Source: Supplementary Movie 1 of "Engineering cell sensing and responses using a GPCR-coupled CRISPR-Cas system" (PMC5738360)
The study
The authors build a system (ChaCha) meant to link ligand sensing by a GPCR to gene regulation by dCas9, and test it in human HEK293T cells. The synthetic receptor hM3D, which recognises the drug clozapine-N-oxide (CNO), carries a TEV protease. The adaptor ARRB2 is joined through a TEV cleavage site to the activator dCas9-VPR-mCherry.

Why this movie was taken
It is part of the description of the system's kinetics. HEK293T cells with an integrated TRE3G-GFP reporter were transfected with the components and a guide RNA targeting TRE3G. Top row, no CNO; bottom row, 20 µM CNO, imaged immediately after addition, about one day after transfection. Left, phase contrast (PhC); middle, mCherry, which tags the dCas9-VPR protein whether or not it is cut from ARRB2; right, GFP, the reporter of TRE3G promoter activity. The receptor's BFP marker is not shown. Widefield, 20x objective, one frame every 0.5 h for 48 h; clock in hours. Scale bar 50 µm.

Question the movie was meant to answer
How do the mCherry and GFP signals change over time, where in the cells is mCherry, and do the two conditions differ?

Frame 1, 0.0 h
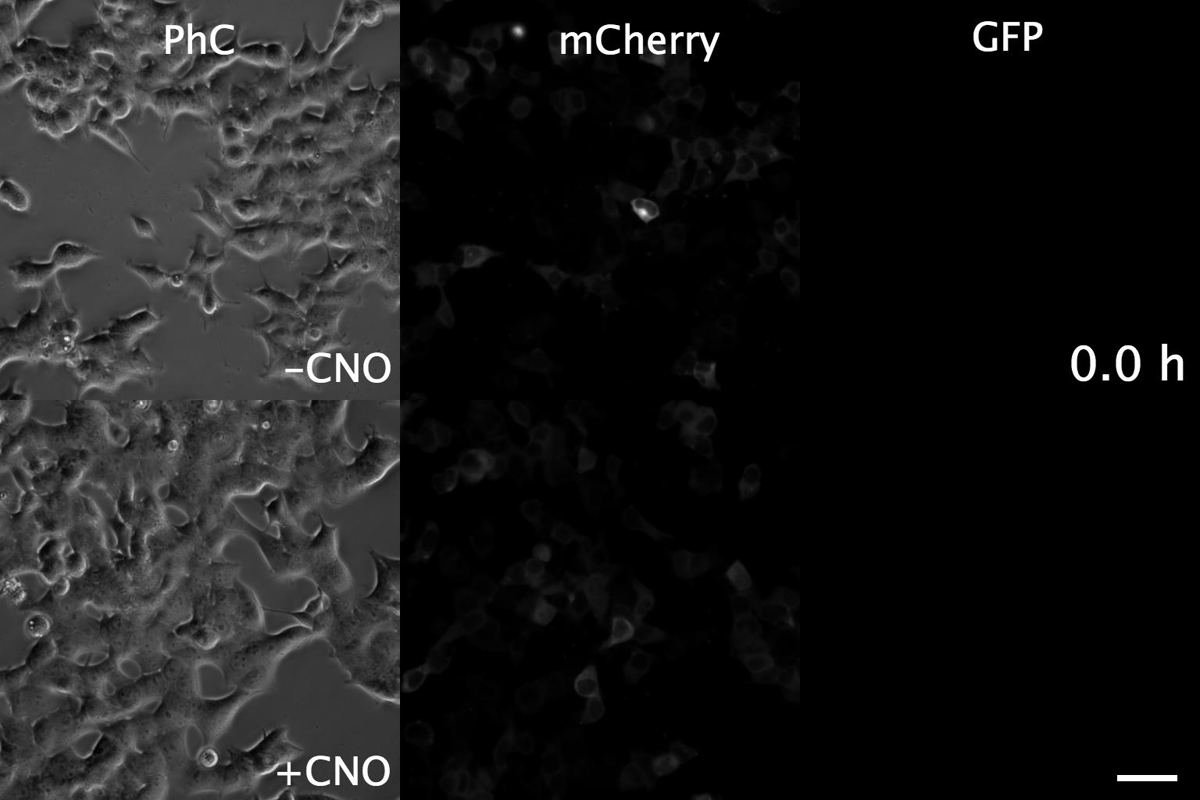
These HEK293T cells carry a synthetic relay from a drug to a gene. When CNO binds hM3D, the receptor should be phosphorylated and recruit ARRB2, bringing the receptor's TEV protease to the cleavage site in the adaptor. The cut would free dCas9-VPR-mCherry to enter the nucleus, where the guide RNA directs it to TRE3G and VPR recruits the transcription machinery to make GFP. The experiment asks whether CNO drives this, how fast, and how much happens without it, since protease and substrate that meet by chance could also cut.

At the start, the activator appears held in the cytoplasm. In both conditions, many mCherry-positive cells show a brighter cytoplasm around a darker nucleus, as expected for intact fusion: ARRB2 is known to be exported from nuclei, and the fusion is large. A few cells are filled more evenly, perhaps because they are rounded or already hold some freed protein; mCherry alone cannot tell cut from uncut. Expression is weak and varies from cell to cell, typical of transient transfection a day earlier. TRE3G is silent at this display setting, with no GFP visible in either condition. Most cells are attached and spread, but the CNO-treated field is more crowded, so raw counts of positive cells will not compare directly.

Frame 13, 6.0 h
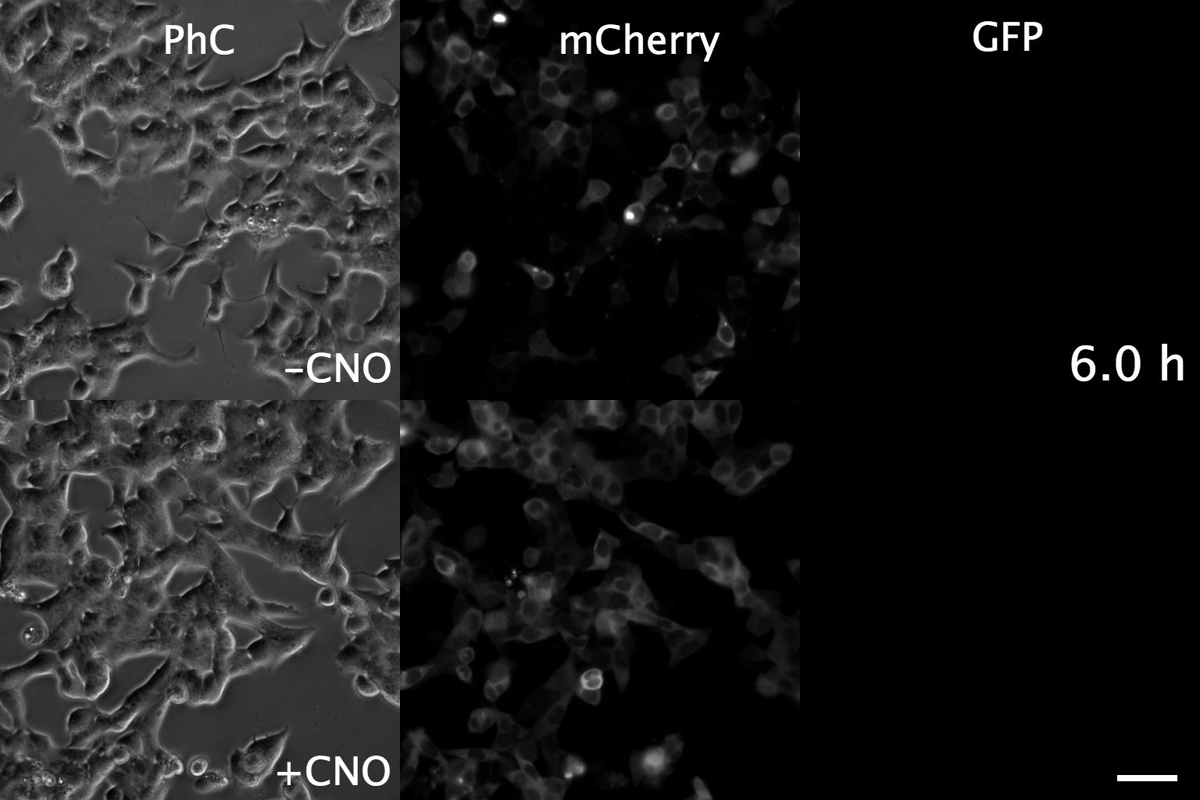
The cells are still building up the activator, and most of it stays outside the nucleus whether or not CNO is present. mCherry rises steadily in both conditions, and many cells that were barely detectable now show a bright cytoplasm around a dark nucleus. A rise shared by both conditions points to continuing synthesis from the transfected plasmids. It is steeper with CNO, however: mCherry-positive area starts equal, near 5% of each field, and reaches about 30% with drug against 17% without. Initial crowding does not explain that divergence. Receptor signalling may be raising plasmid expression or adaptor stability, but this is a guess.

In other cells, GPCRs recruit arrestin within minutes, so six hours should allow some cutting. Any freed dCas9-VPR is probably a small fraction, masked by new uncut fusion; inefficient cutting or slow nuclear entry would look the same. GFP remains undetected in both conditions, so TRE3G output has not reached the display threshold. Transcription, translation and GFP maturation would add further delay.

Some cells already die in both fields. One treated mCherry-positive cell condenses at 3 h and is small bright fragments by 3.5 h, resembling apoptosis; untreated cells turn granular and blebbed at about 4 h.

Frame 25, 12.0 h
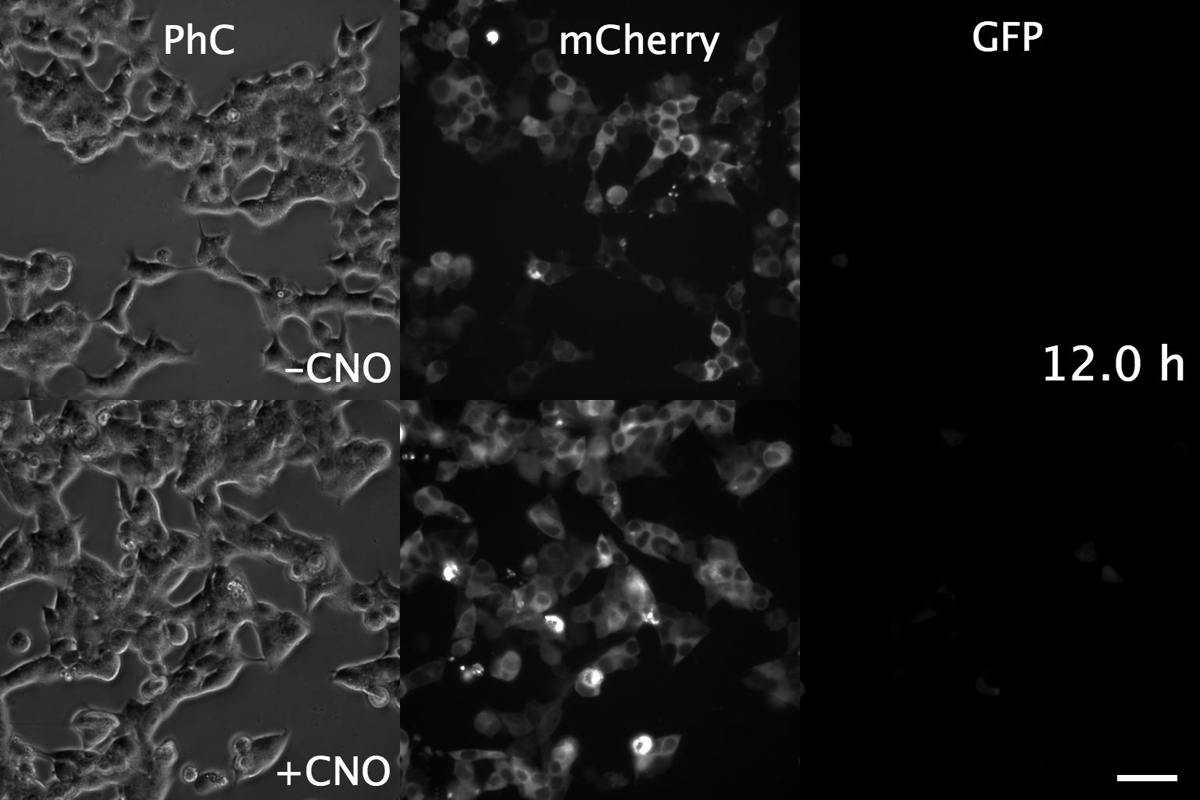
The relay has begun to produce output. Faint GFP is first detectable at about 8 to 9 h in a few cells of both conditions, and by 12 h about ten CNO-treated cells glow faintly, against one clear cell or tight pair without drug. The direction fits CNO-driven cutting, but the numbers are small and the treated field holds more mCherry-positive cells. The untreated signal starts no later than the treated one and shows that the system leaks, perhaps through chance cutting or intact fusion entering nuclei at mitosis.

GFP-positive cells coincide with mCherry-positive cells, yet most nuclei remain darker than the cytoplasm. A small freed pool of dCas9-VPR is therefore probably enough to activate TRE3G, with GFP synthesis and maturation adding to the delay.

mCherry keeps climbing in both conditions, more steeply with CNO. Several treated cells develop intense patches or caps, possibly aggregates, arrestin–receptor endosomes or rounding, stressed cells; a few untreated cells show similar spots. The untreated cells also pull into tighter clumps, opening bare substrate between them.

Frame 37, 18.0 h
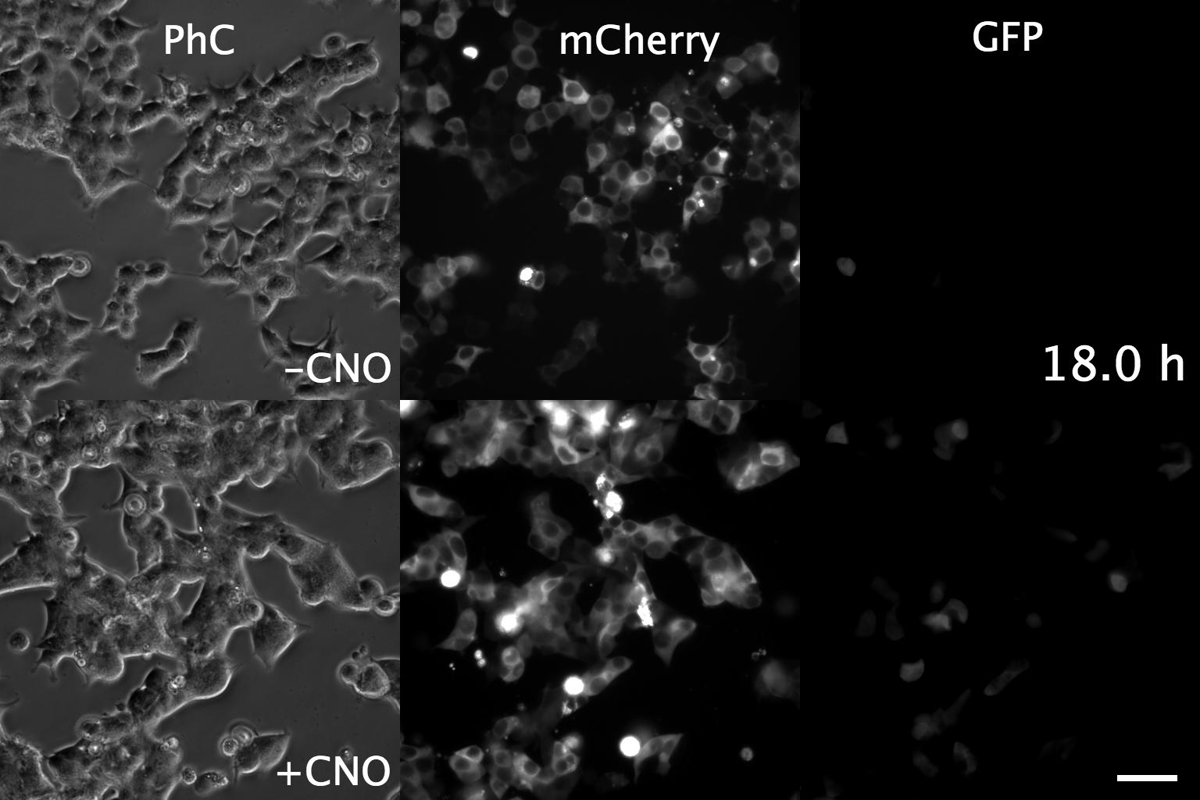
Activation of TRE3G is spreading through the CNO-treated population much faster than through the untreated one. Roughly twenty treated cells now make GFP, up from about ten, and recruitment is gradual, as expected if each cell crosses a threshold at its own time according to its dose of receptor, adaptor and guide RNA. Without drug, one cell brightens and hardly any join it, although many contain mCherry. Neither crowding nor adaptor dose explains the gap well: where mCherry is equally bright (middle range), GFP covers about 16% of the cell area with CNO and 3% without. Receptor and guide RNA doses remain unseen.

Most resolvable nuclei remain darker than the cytoplasm in both conditions, again suggesting that little freed activator is needed. Diffuse mCherry still rises by about a quarter in both, so synthesis continues without drug too. Several treated caps fill into saturated, compact bodies, some matching rounded, refractile cells. The most isolated of these show no clear GFP, which favours stressed or dying cells, or aggregated fusion, over productive signalling.

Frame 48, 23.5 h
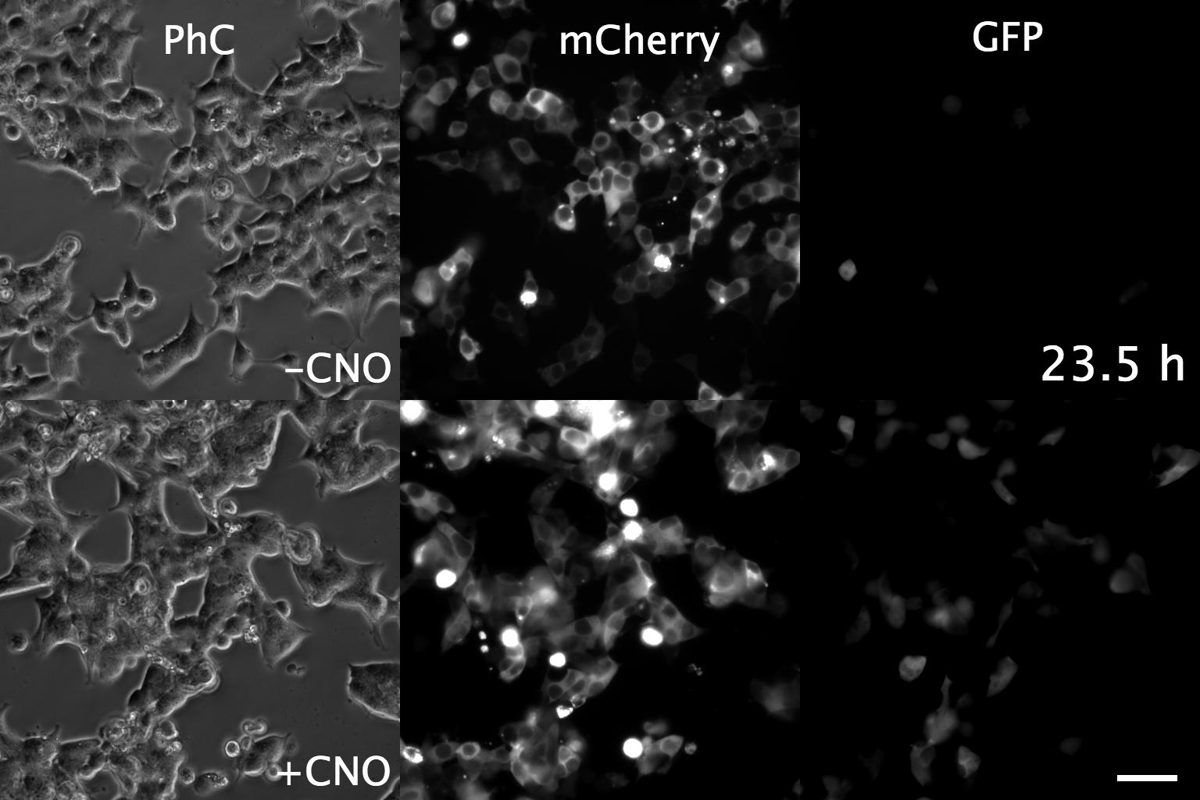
TRE3G output keeps building in the CNO-treated cells, while a weaker leak now spreads without drug. Most treated cells already making GFP brighten and more join them, as expected when transcription adds protein faster than cells lose it. Without CNO, the first GFP cell brightens and about four others become faintly visible. They coincide with clearly mCherry-positive cells, which fits background cutting or nuclear entry that depends on component dose.

Diffuse mCherry is nearly level in the treated cells but still rises by almost a quarter in the untreated ones, which narrows the difference. Resolvable nuclei mostly stay dark. GFP is therefore rising without any visible bulk movement of dCas9-VPR into nuclei, and the widening GFP gap does not follow the mCherry difference.

More treated cells condense into compact, saturated mCherry bodies, and the isolated ones remain without clear GFP. One untreated cell also develops such a body from a patch beside its nucleus, so CNO is not required. Another untreated body sits in or against a faintly GFP-positive cell, so some bodies may be aggregates in living cells.

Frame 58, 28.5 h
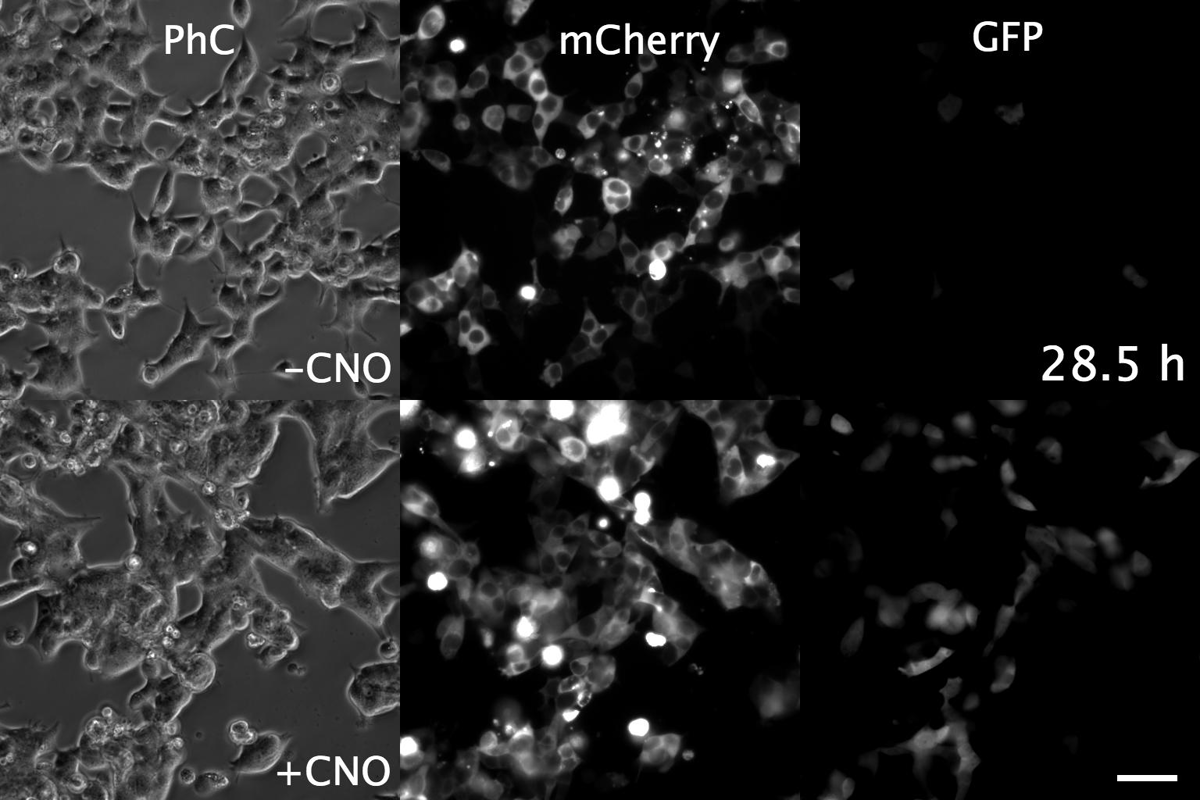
The CNO response keeps strengthening while the untreated leak stays small. Treated cells already making GFP brighten, particularly in the central clusters, and others join them, consistent with continued transcription at TRE3G. Untreated GFP stays confined to a few cells. The original brightest one loses nearly half its summed GFP between 24 and 28 h, without visible division and with its dark nucleus and cytoplasmic mCherry still present. Flattening alone should not remove that much, so GFP loss probably outpaces synthesis there, though leaving focus and faint edges dropping below the display threshold may exaggerate it.

Untreated mCherry-positive cells also divide. One rounds up by 25 h, loses its dark nucleus and fills evenly, then becomes a pair by 26–27 h. Nuclear envelope breakdown would let intact fusion mix with chromatin, supporting mitosis as a possible leak route. This pair shows no GFP yet, so exposure alone did not quickly trigger the reporter. A faintly GFP-positive cell rounds up by 26 h and leaves a GFP-positive pair at 28 h; its GFP began before rounding.

Most other resolvable nuclei stay dark in both conditions. More treated cells form saturated mCherry bodies, while existing bodies persist, suggesting durable aggregates or dying cells.

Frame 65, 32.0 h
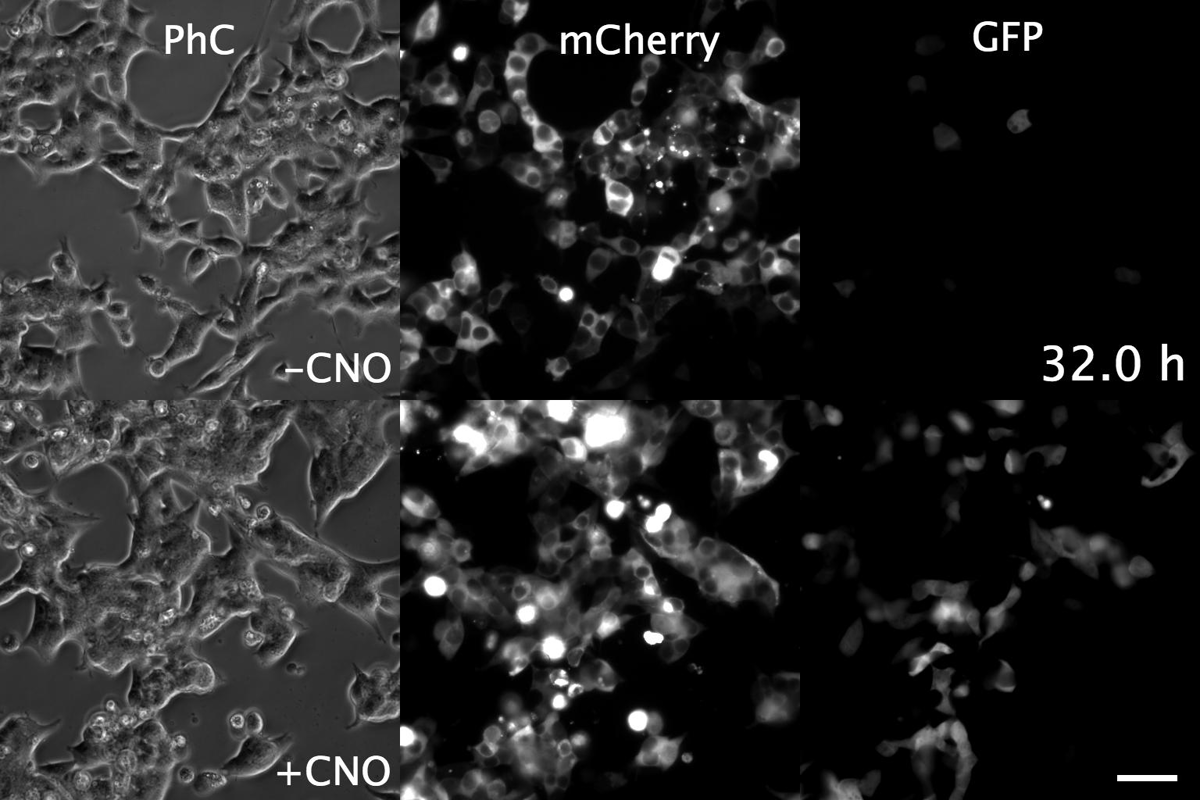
The CNO-treated population is in its fastest phase of TRE3G output: summed GFP rises by about 40% in these 3.5 h, mostly because the central and neighbouring clusters brighten. Without CNO, the leak stays at about half a dozen cells and grows in similar proportion from a far lower level. Two of them brighten clearly while others remain faint or dim, so leak strength varies between cells. Resolvable nuclei in both conditions still mostly exclude mCherry, so GFP continues to accumulate without visible bulk nuclear entry of dCas9-VPR.

Some responding cells may now be dying. In the treated field, a spread, spindle-shaped GFP-positive cell is present until 31 h; at 31.5 h it is gone and small, intense GFP bodies with weak mCherry lie in its place, beside larger mCherry bodies. Collapse of that cell within half an hour is the likeliest reading. It qualifies the earlier view that isolated bodies lack GFP: a cell can activate TRE3G and then condense. Other saturated bodies persist.

The untreated cells keep remodelling their layer. They pull back around a widening, rounded gap, with mCherry-positive cells strung along its edge, probably through cell–cell tension and migration.

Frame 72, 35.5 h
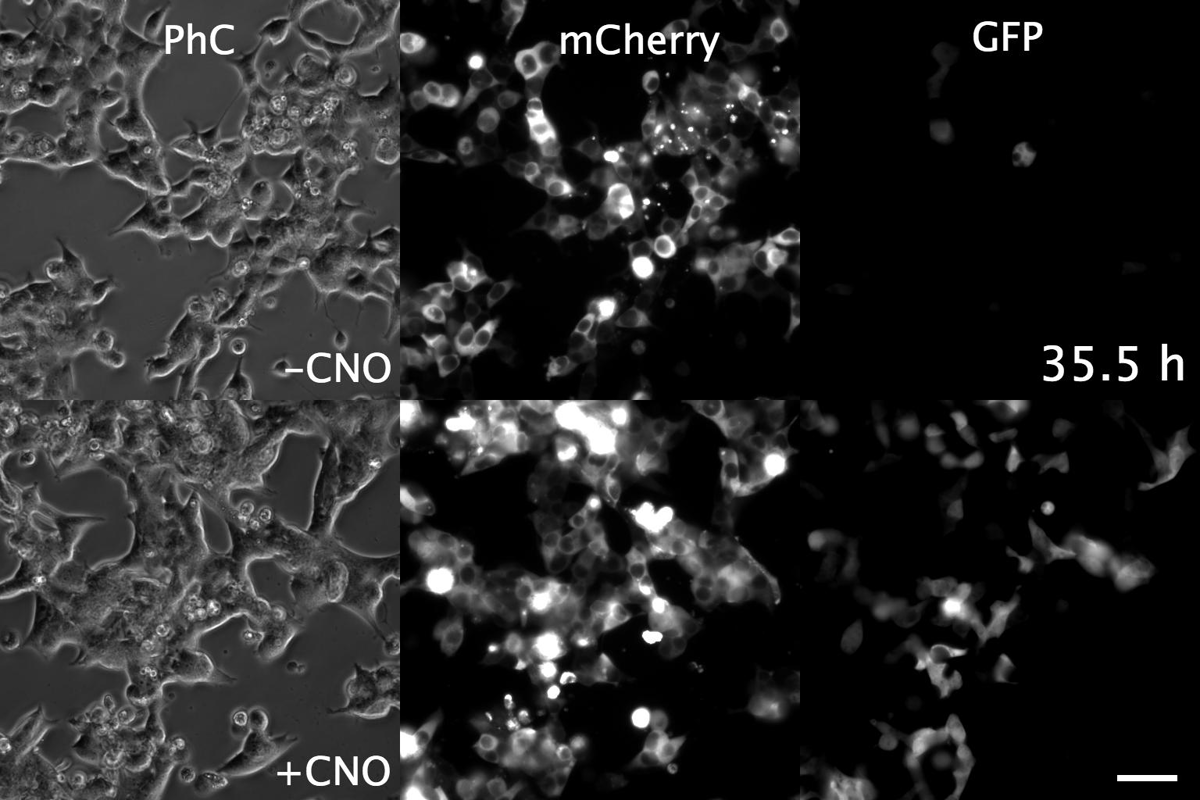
TRE3G output is still climbing under CNO, by nearly a third in 3.5 h, while the untreated leak grows only slightly. Clusters of treated cells brighten further, and one central spot is now intense, from continued GFP synthesis or from cells rounding and stacking there. Without drug, the signal gathers in fewer cells: an upper pair and two neighbours hold or brighten, while the cells nearer the lower edge fade, as if synthesis there no longer outpaces loss. Resolvable nuclei still mostly exclude mCherry in both conditions.

The fate of some overloaded cells becomes clearer. One untreated cell with a ring of cytoplasmic mCherry turns bright and irregular by about 34 h, then shrinks to a compact body by 35.5 h. This resembles apoptotic blebbing and collapse, without CNO. In a treated cell, an elongated mCherry cap has rounded into a saturated body by 34 h, overlapping a still-spread GFP-positive cell, so it could be an aggregate within it or a dying neighbour against it. The small GFP body persists, but rounder and dimmer.

The untreated gap has stopped widening and narrows slightly.

